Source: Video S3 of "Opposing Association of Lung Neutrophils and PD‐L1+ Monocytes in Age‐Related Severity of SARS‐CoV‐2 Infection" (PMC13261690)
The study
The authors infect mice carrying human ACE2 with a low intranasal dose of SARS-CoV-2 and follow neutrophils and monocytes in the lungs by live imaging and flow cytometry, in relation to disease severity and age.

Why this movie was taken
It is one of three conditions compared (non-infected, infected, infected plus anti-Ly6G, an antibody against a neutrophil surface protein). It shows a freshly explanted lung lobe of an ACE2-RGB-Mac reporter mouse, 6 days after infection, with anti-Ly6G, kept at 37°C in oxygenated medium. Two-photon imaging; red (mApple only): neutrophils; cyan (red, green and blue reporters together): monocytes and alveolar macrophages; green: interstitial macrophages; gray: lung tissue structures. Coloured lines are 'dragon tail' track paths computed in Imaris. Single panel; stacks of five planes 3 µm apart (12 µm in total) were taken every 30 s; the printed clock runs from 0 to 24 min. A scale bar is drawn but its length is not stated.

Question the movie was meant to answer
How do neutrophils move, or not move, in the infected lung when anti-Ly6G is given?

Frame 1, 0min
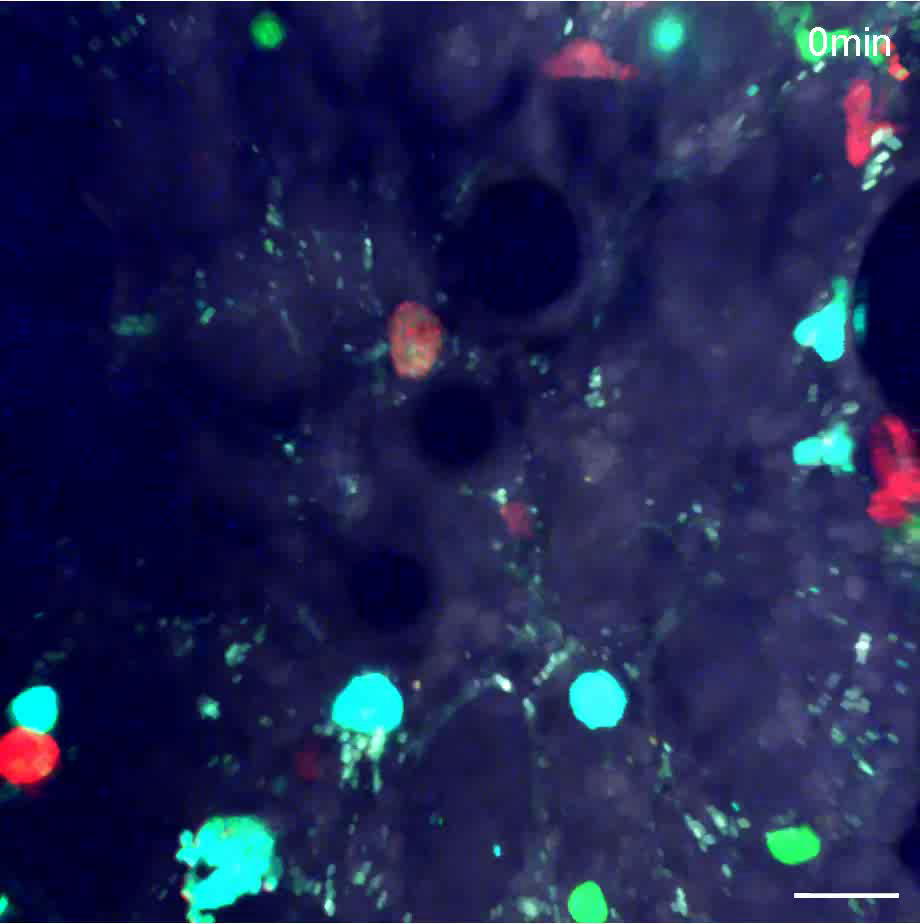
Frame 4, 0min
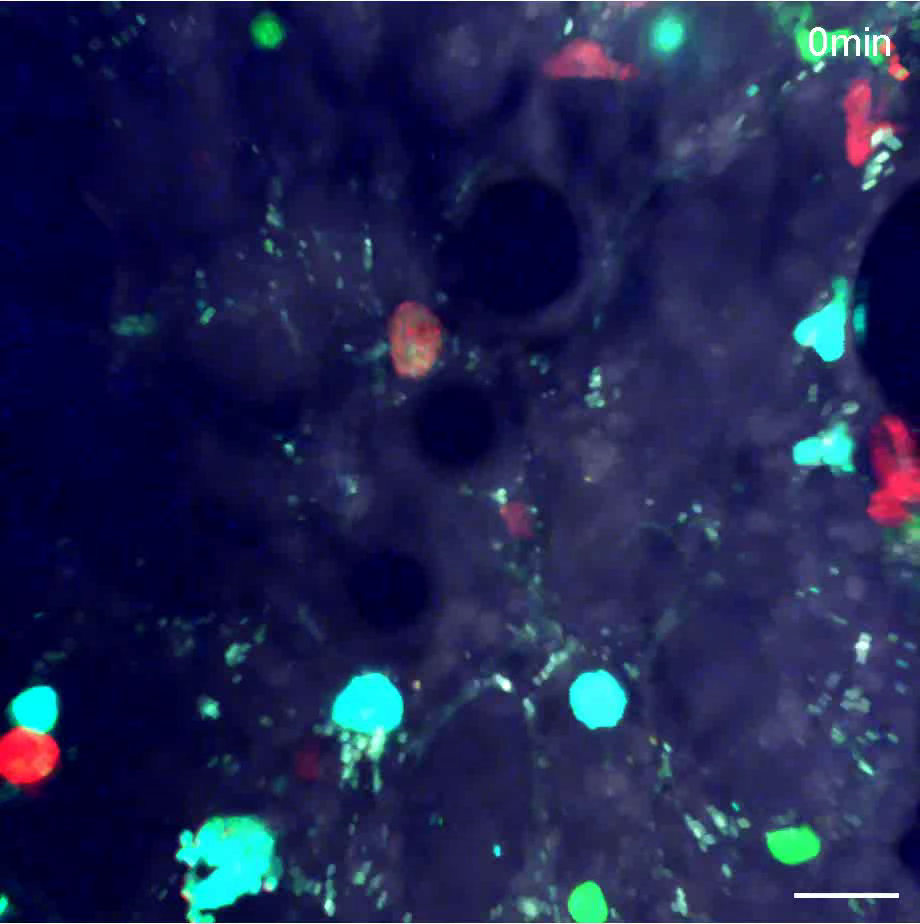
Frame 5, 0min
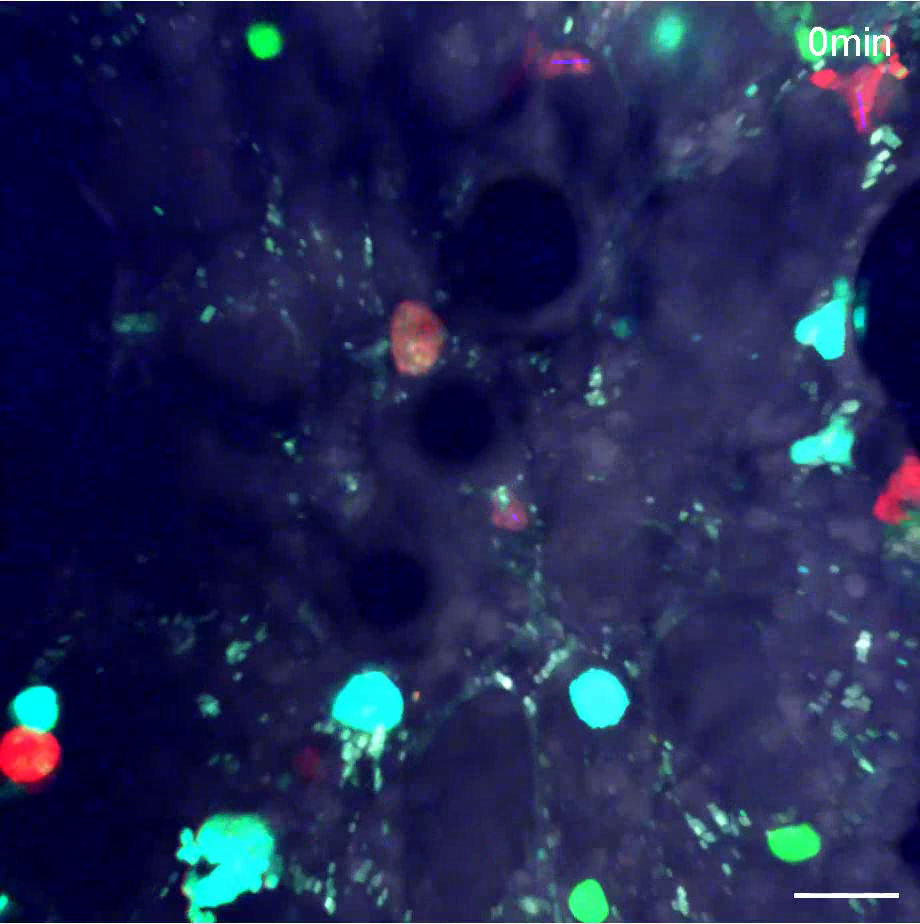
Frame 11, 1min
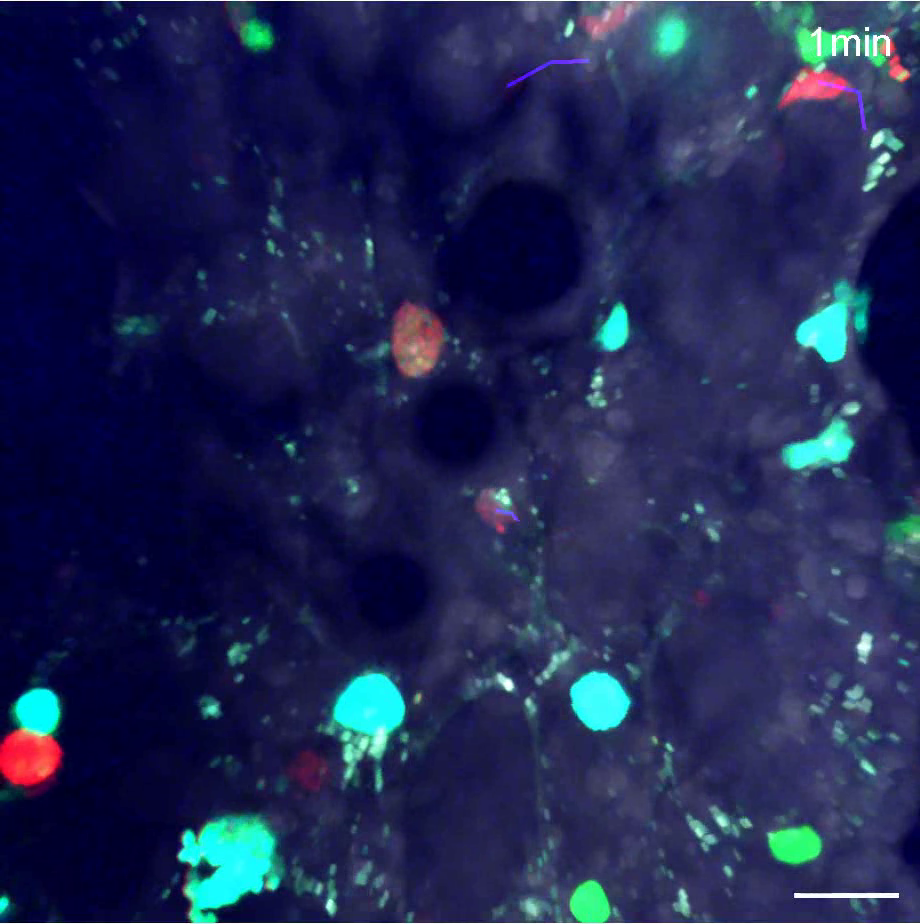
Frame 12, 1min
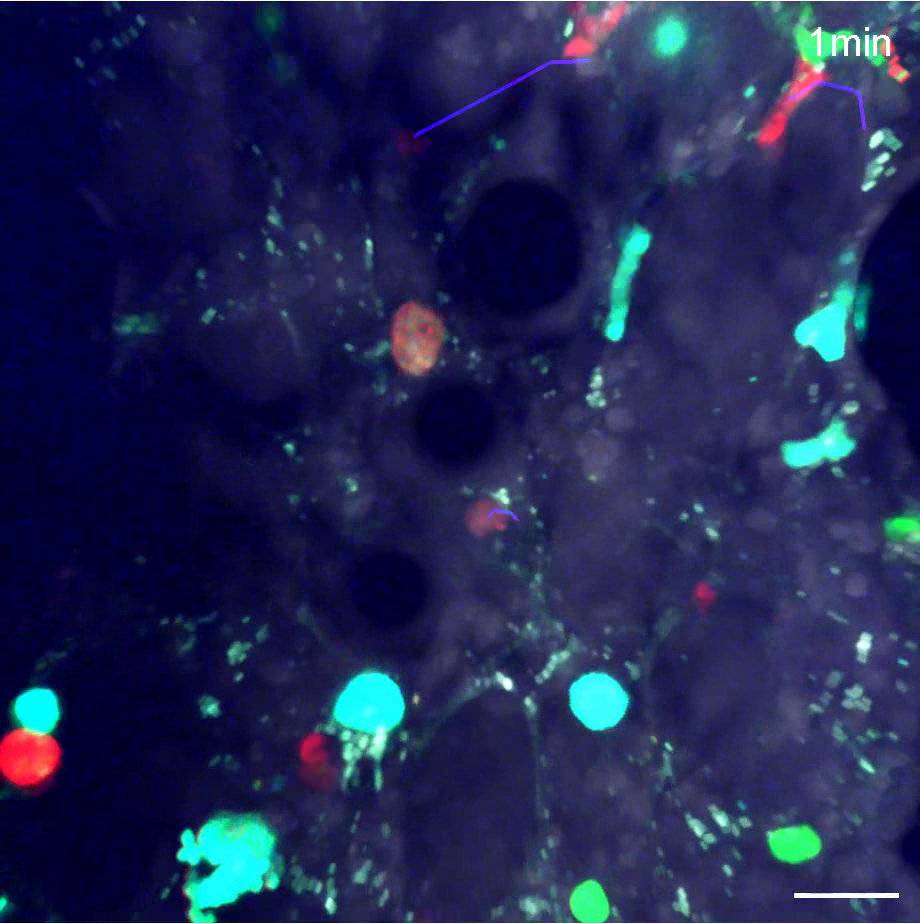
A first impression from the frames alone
A round mApple-only cell rolls about 50° around its partner, then locks in place as the partner reshapes. Seen: the round cell moves around its partner, mostly between about 4 and 8.5 min, with a nearly constant distance between centres, and then holds that angle to the end. The partner is not passive: it starts rounded, becomes wedge-shaped with one face against the neutrophil about when rolling stops (a thin line of overlapping signal marks the border), and is broader and boxier by the end. Inference: loose contact may mature into a stable interface, as in early handling of a dying neutrophil, with the partner doing the work. Free rotation in an airspace, or a change in focal depth, are alternatives. The round cell is large and unusually bright, so its neutrophil identity is not certain.

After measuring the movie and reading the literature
Bright round lung cell swings around its neighbour
In one pair of cells in an infected lung explant treated with anti-Ly6G, a large bright red cell swung about 55 degrees around its neighbour and stayed near that angle, but their visible contact later shrank, so the idea that the neighbour was starting to swallow it is not supported.

Depth, viability, cell identity and the force behind the motion cannot be tested here, and everything below rests on one pair.

A large round mApple-only cell touches a smaller triple-reporter cell in a dark region, probably airspace, at the left edge. The first reader saw it roll about 50°, then lock as the partner reshaped, and suggested early handling of a dying neutrophil.

The swing is real. Over 50 stacks the pair axis turned from 100° to about 42°, mostly between 4 and 8.5 min, at 9-10 µm spacing. Three of 49 steps give 35° of it. The largest, 18.6°, came with almost no tissue movement. A tissue jump of 3-8 px at 4.0 min preceded the fast phase, and a 4.8° change followed jumps at frames 151-155, so a mechanical contribution remains possible.

'Rolls' is not supported. Internal spots turned about 10° while the axis turned 31° (stacks 8 to 16); no-slip rolling correlates poorly. At the largest step the match is weak and a rigid turn fits equally well; one long comparison is ambiguous. Sliding or swivelling is the better description, with tumbling not excluded.

'Locks' holds only for the angle, which stayed within 35-46°. Contact was 6.0 µm before the swing, 4.6 during it, 5.7 in the wedge phase and 3.7 from 19 min on. The rise after the swing agrees with the first reader; the later fall does not. In 17 of 18 settings every late stack had less contact than every wedge-phase stack, and neither blur nor 30% dimming reproduces the fall. Overlap disappeared. Tilt in depth could also shorten projected contact, so loosening is an inference. The partner began to elongate during the swing, not when it ended, and grew in projection as contact fell. No cup or uptake followed.

In the non-infected movie 0 of 2 touching pairs swung, though they lie in tissue and are imperfect controls. No pair was found in the infected movie without anti-Ly6G, so no link to infection or treatment can be drawn.

The red cell is about 11 µm wide and nearly saturated. In Figure S2A neutrophils are the dimmest of three types for mApple, and some mApple-high, ECFP-negative lung cells are macrophages.

Figure 3C shows the pair before and after the swing without comment. I found no pair dynamics in the text passages or legends. The nearest opened work shows macrophages crawling in airspaces. What remains new is one swivelling pair; efferocytosis is unlikely.

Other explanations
1) Early efferocytosis or interface maturation with locking (first reader), about 8%. For: the partner flattens and contact rises from 24 to 30 px after the swing. Against: mean contact did not exceed the pre-swing value at the standard threshold, then fell to 19 px, with overlap lost and no cup or uptake. Needs viability dye, depth and longer imaging; cannot be run.

2) Passive displacement by tissue or fluid movement, about 20%. For: the fast phase follows the 4.0-min lobe jump, and a 4.8° change follows the jumps at frames 151-155. Against: the largest step has almost no tissue movement. Fluid flow is untested.

3) Out-of-plane tumbling or focus change as the main cause, about 14%. For: texture matches worst at the 18.6° step, and red projected area falls about 4%. Against: spacing is nearly constant and surroundings are static. A contribution is not excluded.

4) True no-slip rolling, about 3%: rejected where texture correlations are usable.

IDENTITY (not resolved): the red cell is about 11 µm wide and nearly saturated (mean red 238-244; four smaller or elongated red cells in the same movie 181-206). It may be a rounded neutrophil or an ECFP-negative macrophage: PMC5834790 says ECFP-negative mApple-high lung cells comprise interstitial and a minor fraction of alveolar macrophages. In Figure S2A neutrophils are the dimmest of the three types shown for mApple.

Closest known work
Nearest opened: PMC12594175 (opened by keyword), intravital imaging of alveolar macrophages crawling on alveolar walls and taking up particles, with neutrophils entering airspaces. Same setting; different: no pair swivelling in the passages read. What is left as new is only the one-pair swing with later contact shrinkage.
PMC13261690 (source, opened by keyword): R+/RGB+ aggregates and R+ speed; no pair dynamics found.
PMC5834790 (opened by keyword): reporter expression; bears on identity only.
PMC7616420 (opened by keyword): macrophages in influenza-injured lung engulf myeloid cells in vivo, shown by chimeras; no contact dynamics in the passages read.
PMC6746390 (abstract only, not opened): tethering of neutrophils to macrophages during fungal shuttling in zebrafish.
Eight searches, titles and abstracts only, showed no leukocyte swivelling round another in lung.

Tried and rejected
Whole-image jump as cause of the largest step: rejected. No-slip rolling: rejected where texture is usable. Lasting growth of the interface: rejected across 17 of 18 settings; blur and up to 30% dimming of green do not reproduce the late fall. Unusable: rotation of the orange round cell as control (matches jump by up to 40° as bright cells pass); reference centroids in a check (other cells pass), replaced by tissue windows; first scale-bar reading (image border), replaced in a check. A check failed on a reference cell. Against my reading: the contact rise after the swing, the ambiguous texture comparison (stacks 6 to 25), the rigid-turn fit at the largest step, and the 4.8° change after the late tissue jumps.

